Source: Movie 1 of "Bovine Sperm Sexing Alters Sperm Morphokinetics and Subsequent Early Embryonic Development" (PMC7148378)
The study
The authors compare frozen-thawed bull semen before and after flow-cytometric sex sorting (by DNA content, using Hoechst 33342). They measure sperm movement, then fertilize in vitro matured cow oocytes with each type of sperm and follow early development.

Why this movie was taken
It is one of the example recordings from the sexed-sperm group. After overnight incubation with sperm, cumulus cells were removed and each presumptive zygote was placed in its own well of a time-lapse incubator (EmbryoScope, 38.8 °C, 6% CO2, 6% O2). One specimen in one well (label "Well 1"), single panel, greyscale, no fluorescent marker described. The paper notes that dark bovine cytoplasm masks pronuclei, so their presence or absence cannot be seen. The printed clock runs from 23.6 h to 45.7 h, apparently hours after insemination; 109 frames, so about 12 min apart if evenly spaced. No scale bar; image scale not given.

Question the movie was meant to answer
What, if anything, changes in this specimen over the recorded period, and when?

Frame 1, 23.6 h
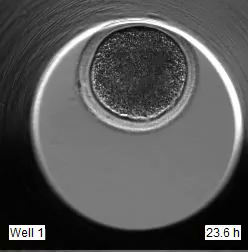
The specimen is a presumptive bovine zygote, still a single cell at 23.6 h. One unbroken, nearly circular outline encloses the whole cytoplasm, with no cleavage furrow. The zona pellucida, the glycoprotein coat that sperm must bind and cross, surrounds it as a pale, intact shell. The cell nearly fills this shell, leaving only a thin perivitelline space, slightly wider where the cell margin is a little flattened. Abundant lipid droplets, typical of cow oocytes, probably make the cytoplasm dark and granular, hiding any pronuclei; I cannot make out a polar body either. This frame therefore cannot tell a fertilized egg from an unfertilized one.

Normally, the fertilizing sperm triggers calcium oscillations that release the oocyte from metaphase II arrest. Maternal and paternal pronuclei then form, replicate their DNA and move together, and the sperm-derived centrosome helps organize the first mitosis. In other bovine IVF work, first cleavage came at about 31 h on average in zygotes that became blastocysts and about 35 h in those that later arrested (PMC10036495), driven by stored maternal mRNA and protein, before major activation of the embryo's genome.

Recording thus begins several hours before a typical first cleavage. It tests whether an egg exposed to sex-sorted sperm divides, when, and into how many cells, or whether it stays whole or fragments. Cleavage would suggest activation, though parthenogenetic activation could also produce it.

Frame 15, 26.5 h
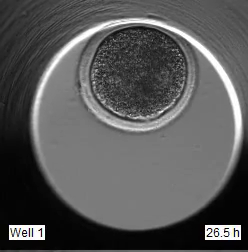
The presumptive zygote has not divided by 26.5 h: it remains one cell, with no furrow, no elongation and no fragments shed into the perivitelline space. The cell's diameter and its fit within the intact zona are essentially unchanged, so the plasma membrane is evidently still holding its volume, with no sign of swelling, shrinkage or lysis.

The granular cytoplasm shows only faint, shifting differences in darkness. Slow movement of lipid droplets and organelles could cause these, but video compression blurs the same fine texture, so I would not read them as pronuclear migration or spindle assembly.

If the egg was fertilized, it is probably finishing DNA replication or in G2, before cyclin B–CDK1 drives mitotic entry; cortical actomyosin would build a furrow only after chromosome separation. An unfertilized oocyte still arrested in metaphase II would look the same. At this age, a lack of cleavage is not yet evidence of failure.

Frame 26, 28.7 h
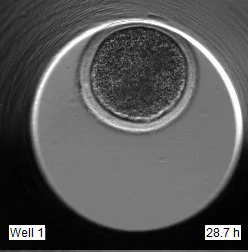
The presumptive zygote is still a single, undivided cell at 28.7 h, somewhat before the average first cleavage in other bovine IVF work (about 31 h in zygotes that became blastocysts, PMC10036495). Its margin stays smooth and nearly circular within the intact zona, with the same slight flattening beside the perivitelline space. No furrow started and then regressed. Cytokinesis leaves two persistent blastomeres, so a completed division would be plain to see here.

The darker, cloudy zones in the cytoplasm shift only faintly and without a consistent direction, so they give no sign of lipid droplets and organelles being cleared around a spindle. Dense cytoplasm could still hide a spindle, however.

The steady cell outline suggests that cortical tension and membrane integrity are being maintained. A fertilized zygote that has not yet reached mitosis remains entirely possible, as does an oocyte that was never activated. Only the fastest zygotes would be expected to have divided by now, so staying whole is not yet evidence for delay or arrest.

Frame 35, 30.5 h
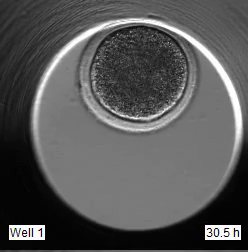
The presumptive zygote remains a single cell at 30.5 h, but its surface and cytoplasm have changed together. From about 29.9 h the whole outline widens by 1 to 1.5% of its diameter while the zona stays the same size, so the cell is probably relaxing its cortex and spreading slightly, or swelling a little. At the same time the cytoplasm becomes more concentric: until about 29.7 h the dark zones were patchy and off-centre, and they then merge into a modestly darker centre ringed by brighter, coarser granules beneath the membrane, with a smoother lower margin. Because both changes persist over several frames, and the zona stays equally sharp, I take them more seriously than the earlier directionless shifts.

Microtubules and actin probably reposition lipid droplets and organelles here. In frog eggs a wave of cortical relaxation accompanies entry into M-phase (PMC5636809), so this could be a sign of approaching mitosis, but an ageing, unfertilized oocyte can also redistribute its organelles. No furrow, elongation or fragment has appeared, and the zona is intact, so neither mitotic entry nor fertilization is established. A first cleavage at an ordinary time remains possible.

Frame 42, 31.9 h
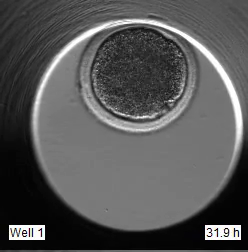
The cell has begun to contract its cortex, over its whole surface and most sharply at two places. It kept a smooth margin until about 31.3 h. Between 31.3 and 31.7 h its diameter fell by 2 to 3% on all sides, undoing and overshooting the widening that began near 29.9 h, while the zona did not change. The lower right margin flattened slightly at 31.5 h, folded into a sharp notch by 31.7 h, and at 31.9 h is rough and bright-edged, with a second, shallower indentation at the upper right. Hours of quiet thus gave way to membrane ingression within about 24 minutes.

In other animal zygotes, anaphase spindle signals activate RhoA, which assembles the actomyosin ring that draws in the membrane. The two indentations could be opposite ends of one off-centre furrow, or separate furrows from a multipolar spindle. Shrinkage of the whole outline, however, means that tension rose well beyond any narrow ring. In frog eggs a relaxation wave at M-phase entry is followed by a contraction wave at M-phase exit (PMC5636809), and the widening-then-contraction here would fit such a sequence. Cortical blebbing or fragmentation is still possible, because no boundary yet crosses the cytoplasm. The timing makes the earlier changes more plausible as preparation for mitosis, and makes continued metaphase II arrest less likely, though fertilization itself remains unproven.

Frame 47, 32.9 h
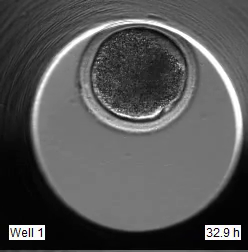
The cell keeps its lower-right step but the far-side fold moves and then smooths out, so a moving cortical contraction now fits better than two ends of a stationary furrow. By 32.3 h the lower-right notch, which had shifted some 20° along the margin since 31.7 h, has become a clean step holding one or two small, bright bodies. These could be cytoplasmic fragments or a polar body exposed as the cortex pulled back. The step then stays in place to 32.9 h, although its recess is already closing.

The upper-right fold meanwhile travels roughly 30° along the margin toward the cell's right side between 31.9 and 32.5 h. Behind it the membrane moves back out before the granules do, leaving a smooth, grey crescent from about 32.6 h. A continuous dark membrane line runs outside this crescent, so it is more likely organelle-poor cytoplasm, like a broad flat bleb, than widened perivitelline space. A dark band builds between the two sites; it may be crowded organelles pushed inward, or a cleavage plane seen obliquely. No complete boundary crosses the cell, so a tilted or multipolar division remains possible but is not demonstrated.

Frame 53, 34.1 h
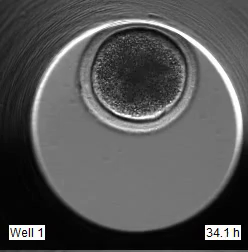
The cell is relaxing its ingressions rather than completing a visible cleavage. The lower-right step becomes shallower from about 33.1 h, and by 34.1 h only a slight nick remains, with the small bright bodies no longer distinct. On the opposite side, granular cytoplasm gradually refills most of the smooth crescent. This recovery takes about an hour, slower than the initial folding. The overall diameter does not rebound, so the cortex as a whole stays drawn in while the local folds flatten.

Inside, the off-centre dark band gives way by 33.9–34.1 h to a broad dark centre with a bright granular rim. The centre has darkened by more than a quarter since 32.3 h, the largest cytoplasmic change so far, so lipid droplets and organelles are probably being drawn into a new, strongly concentric arrangement.

A division furrow now looks less likely to have sealed. A furrow whose actomyosin ring failed could regress like this, probably leaving a binucleate cell, but a transient cortical contraction without chromosome separation would look similar. Blastomeres rounding back against each other, or stacked along our line of sight, could also hide a real boundary. The intact zona and full outline argue against lysis; fertilization remains unproven.

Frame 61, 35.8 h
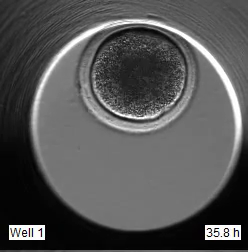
The cell has settled into a quieter state after its reversible contraction: from 34.1 to 35.8 h no new furrow forms and no boundary crosses the cytoplasm. The lower-right nick neither deepens nor disappears, so relaxation has largely stalled. A patch of stiffened cortex, or a small body pressed against the membrane, could hold this dent without active constriction.

Inside, the ragged dark centre becomes broader and more even and is darkest near 35.3 h, while the surrounding granular rim is at its brightest; granules thin slightly again beneath the upper-right margin. Microtubules probably gather lipid droplets and organelles centrally, as might happen around re-forming nuclei in interphase, but dense cytoplasm hides any nuclei and an ageing oocyte could look similar.

The lasting single outline makes regressed cytokinesis or a transient cortical contraction more likely than slow, ongoing furrowing, although blastomeres stacked in depth remain possible. If the cell cycle continues, a later round of cortical contraction would help distinguish cycling from arrest.

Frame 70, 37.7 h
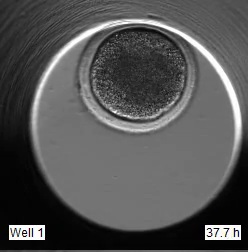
The cell remains undivided and its cortex is largely quiet from 35.8 to 37.7 h: no second round of furrowing begins, and no boundary crosses the cytoplasm. The lower-right nick persists as a shallow dent, while the upper-left margin flattens only slightly, too little to count as a new contraction.

The slower change is inside. The compact dark centre is still obvious at 36.6 h but lightens steadily from about 36 h, and by 37.5–37.7 h it has lost its sharp edge and grades into a finer, dimmer granular rim. Lipid droplets and organelles are probably dispersing as cytoskeletal organization loosens; the zona stays equally sharp, so a focus change is an unlikely cause. This weakens my suggestion that they were gathering around re-forming interphase nuclei.

About six hours after the first ingression, the lack of another contraction does not yet exclude a slow cell cycle, but it fits arrest after failed cytokinesis or an ageing, unfertilized oocyte. The maintained outline and intact zona show no sign of lysis.

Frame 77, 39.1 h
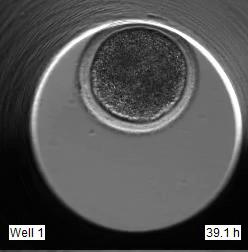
The cell stays undivided and its cortex stays quiet, while its cytoplasm continues to lose its concentric organization. The single dark centre is still recognizable at 37.9–38.1 h. From 38.3 h it breaks into uneven patches, and by 38.7–39.1 h two vague dark zones, upper left and lower right, lie on either side of paler granular cytoplasm, while the rim is finer and less distinct.

Lipid droplets and organelles are probably being redistributed as microtubule and actin organization changes. Two dark zones might suggest material gathering around two nuclei after failed cytokinesis, but their edges are diffuse and shift between frames, so I would not identify them as nuclei or blastomeres. Loosening of the cytoskeleton in an arrested zygote or ageing oocyte could look similar.

The lower-right margin keeps a shallow, slightly flattened dent without deepening, so no second contraction has begun. The steady outline shows that the cell is still holding its volume, but not whether its cell cycle continues.

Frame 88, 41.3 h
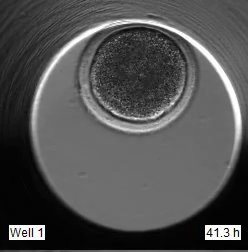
The cell remains undivided, but its cytoplasm is regaining a concentric pattern and its outline is slowly widening. The two vague dark zones remain on either side of paler granules until about 40.3–40.5 h. By 40.9–41.3 h they blend into one broad, still uneven dark centre, with a clearer rim of bright granules, strongest along the lower margin. Lipid droplets and organelles are probably being moved by microtubules and actin; the zona's edge is no sharper than before, so focus is an unlikely cause. The blending weakens the idea that the two zones marked separate nuclei. Over the same two hours the cell's diameter grows by about 1%, as if its cortex were relaxing again.

The lower-right margin stays flattened, and its old dent looks a little crisper by 41.3 h, without drawing inward. A widening outline together with a concentric pattern also preceded the ingression at 31.5 h, so a cell still cycling might be approaching another contraction. The concentric pattern alone predicts little, since it also came and went without furrowing after 34 h. An arrested zygote or ageing oocyte remains possible.

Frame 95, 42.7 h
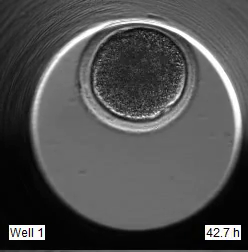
The cell has begun a second round of cortical contraction, about 10.8 h after the first and at the same site. The outline goes on widening until about 42.1 h, then its diameter drops by 2 to 3% by 42.7 h, so tension again rises over the whole surface. The lower-right margin is still smooth and flattened at 41.9 h, but by 42.3 h it has folded into a step, deepest at 42.5 h, with a small bright body in the recess. At 42.7 h this step is already shallower, while the top and then the upper-left cortex flatten and granular cytoplasm draws back there. No boundary crosses the cell.

This weakens my earlier lean toward arrest. The interval is longer than the roughly 5 to 8 h between average first and second divisions in cultured cow embryos (PMC10036495), but mouse embryos that cannot complete cytokinesis keep attempting it every 10–20 h (PMC8096435), and eggs of other animals show CDK1-timed contraction waves (PMC5636809). The cell is probably activated and still cycling without completing cytokinesis, though two events do not prove a rhythm. The lower-right-to-opposite-side order could be a travelling actomyosin wave, or another failing furrow. The recurring site may be cortex near a polar body, if the bright body is one. Parthenogenetic activation remains possible.

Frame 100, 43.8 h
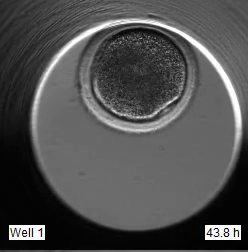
The cell's cortex is contracting again at the lower-right site, after a brief relaxation, but it still has not divided. The step, sharpest at 42.5 h and shallow at 42.7 h, is pulling in once more from about 42.9 h, now as a broad flattening; this deepens through 43.3 h, and by 43.8 h it forms a wide, smooth, slightly concave facet with pale material in the recess. On the far side, the flattening first seen at the top at 42.5 h travels about 40° along the margin to the upper left by 43.1 h. The upper-left edge then becomes ragged and poorly defined, granules draw back from it, and coarse granules lie below a dark crescent at the top.

The travelling far-side fold resembles a contraction wave, but one wave crossing the cell is too simple, because the lower-right site stays put and has contracted twice within about 1.5 h. Actomyosin may be pulsing there, or a one-sided furrow may be trying to ingress. Such a broad facet fits regional cortical tension better than a narrow contractile ring, though a tilted furrow could look similar. The pale material could be a polar body, a fragment or just perivitelline contents. Continued cycling remains likely, but fertilization is still unproven.

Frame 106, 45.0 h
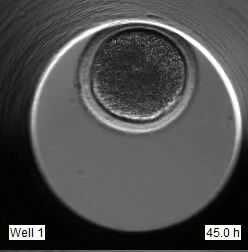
The cell is relaxing its second contraction without dividing, so this episode is ending much as the first did. The concave lower-right facet is already shallower by 44.0 h, mostly filled out by 44.4 h, and by 44.6–45.0 h only a slightly roughened, flattened margin remains, with a little pale material beside it. No boundary crosses the cytoplasm. Both episodes lasted roughly 2 to 2.5 h from first fold to near-recovery, probably as cortical actomyosin assembled and then disassembled. This makes the one-sided furrow I considered at 43.8 h less likely to be progressing towards cleavage.

Inside, the dark centre separates again into two diffuse zones with paler granules between them, clearest at 44.8–45.0 h. They resemble those at 39 h, but their shifting edges still do not identify nuclei. Repeated, reversible contraction suggests an activated cell cycling without cytokinesis, although cortical instability in an ageing, unfertilized oocyte remains possible.

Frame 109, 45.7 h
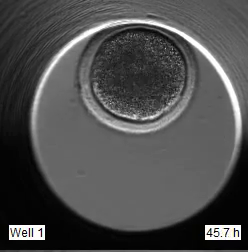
The cell finishes relaxing its second contraction and ends the recording undivided at 45.7 h. At the recurring contraction site, the rough edge of 45.0 h fills out by 45.4 h and stays nearly smooth, with the pale material no longer distinct. Cortical tension has probably evened out there as local actomyosin disassembled, but recovery is not complete everywhere: the upper-left margin stays hazy, and the cell's diameter remains about 2% below its value just before this contraction. A tiny nick appears in the margin nearby at 45.4–45.7 h, too small to call a new furrow. The two dark zones partly blend into one uneven centre, so they were probably shifting lipid droplets and organelles rather than stable nuclei.

Over 22 h, then, the specimen stays a single cell in an intact zona, contracting reversibly at about 31.5–34 h and 42–45 h. Blastomeres stacked in depth now seem unlikely, since the folds flattened both times without leaving a boundary. Cell-cycle-timed contraction without successful cytokinesis is my favoured guess, but two episodes cannot establish a cycle. An ageing, unfertilized oocyte or parthenogenetic activation remains possible, and one specimen cannot show that sex sorting caused the failure.

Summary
A fertilized cow egg normally leaves metaphase II arrest, forms two pronuclei, enters mitosis on stored maternal products and divides by actomyosin cytokinesis, in other IVF work at about 31 h on average in zygotes that became blastocysts and 35 h in those that arrested (PMC10036495). This specimen never completed a visible division. It was a smooth single cell from 23.6 to about 31.3 h, widening by 1 to 1.5% from 29.9 h. Its cortex then contracted over the whole surface (diameter down 2 to 3%) and folded at one site (31.5–31.9 h), with a shallower fold that travelled along the far side. Both folds relaxed by about 34 h, leaving a small nick. A cortically quiet period followed, in which the cytoplasm became strongly concentric and then patchy. From about 41 h the outline widened again, and from 42.3 h the cortex contracted at about the same site, drew in once more by 43.8 h, and was nearly smooth there by 45.7 h. The zona stayed intact, without visible lysis or widespread fragmentation. My favoured guess is an activated egg whose cell cycle continued without successful cytokinesis. An ageing, unfertilized oocyte with an unstable cortex is still possible, and so is spontaneous activation of one: about a fifth of bovine oocytes activate after 36–48 h of ageing in culture (PMC8308928).

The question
The movie answers this partly. It clearly shows that the outcome is unchanged: the specimen is one undivided cell at 23.6 h and at 45.7 h. What changes is its cortex, in two reversible episodes. The first runs from about 31.5 to 34 h (ingression at 31.9 h, mostly recovered at 35.8 h). The second runs from about 42.3 to 45 h (step at 42.5 h, mostly recovered at 45.7 h). The cytoplasm changes too: its centre darkens by about a third between 32.3 and 35.3 h, then lightens again by about 40 h, while the zona stays equally sharp, so focus is an unlikely cause. The movie cannot show whether the egg was fertilized, whether its nucleus divided, or why cleavage failed, and one specimen cannot implicate sex sorting.

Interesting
First, the two contractions began about 10.8 h apart, and each followed a slow widening of the outline. In frog eggs, relaxation at M-phase entry precedes contraction at M-phase exit (PMC5636809), and mouse embryos unable to complete cytokinesis repeat their attempts every 10–20 h (PMC8096435). Another sexed-sperm embryo from this study contracted reversibly at about 31–33 h, then divided near 39 h, so such a contraction can precede real cleavage. My confidence in a CDK1-driven cycle is moderate at best, because two events do not establish a rhythm. Live H2B and CDK1 reporters, longer recording, and unfertilized and parthenogenetic controls would test it.

Second, both contractions started at about the same cortical site, with small bright bodies in the recess, while the far-side fold moved some 30–40° along the margin in about 40 min. A persistent cortical specialization, perhaps near a polar body or off-centre spindle, could set the fixed site, and a contraction wave could carry the moving one. I am fairly sure of the recurrence and the movement, but unsure what the bodies are. Imaging actin, active RhoA, DNA and microtubules in three dimensions would help.

Third, the dark cytoplasm gathered strongly at the centre after the first contraction and more weakly around the second, with two vague zones near 39 and 45 h. This may reflect cytoskeletal transport of lipid droplets, possibly around hidden nuclei. I am fairly confident of the central darkening, but not of its cause or of the two zones, since compression affects fine texture. Confocal lipid and DNA imaging, with nocodazole or cytochalasin treatment, would test it.

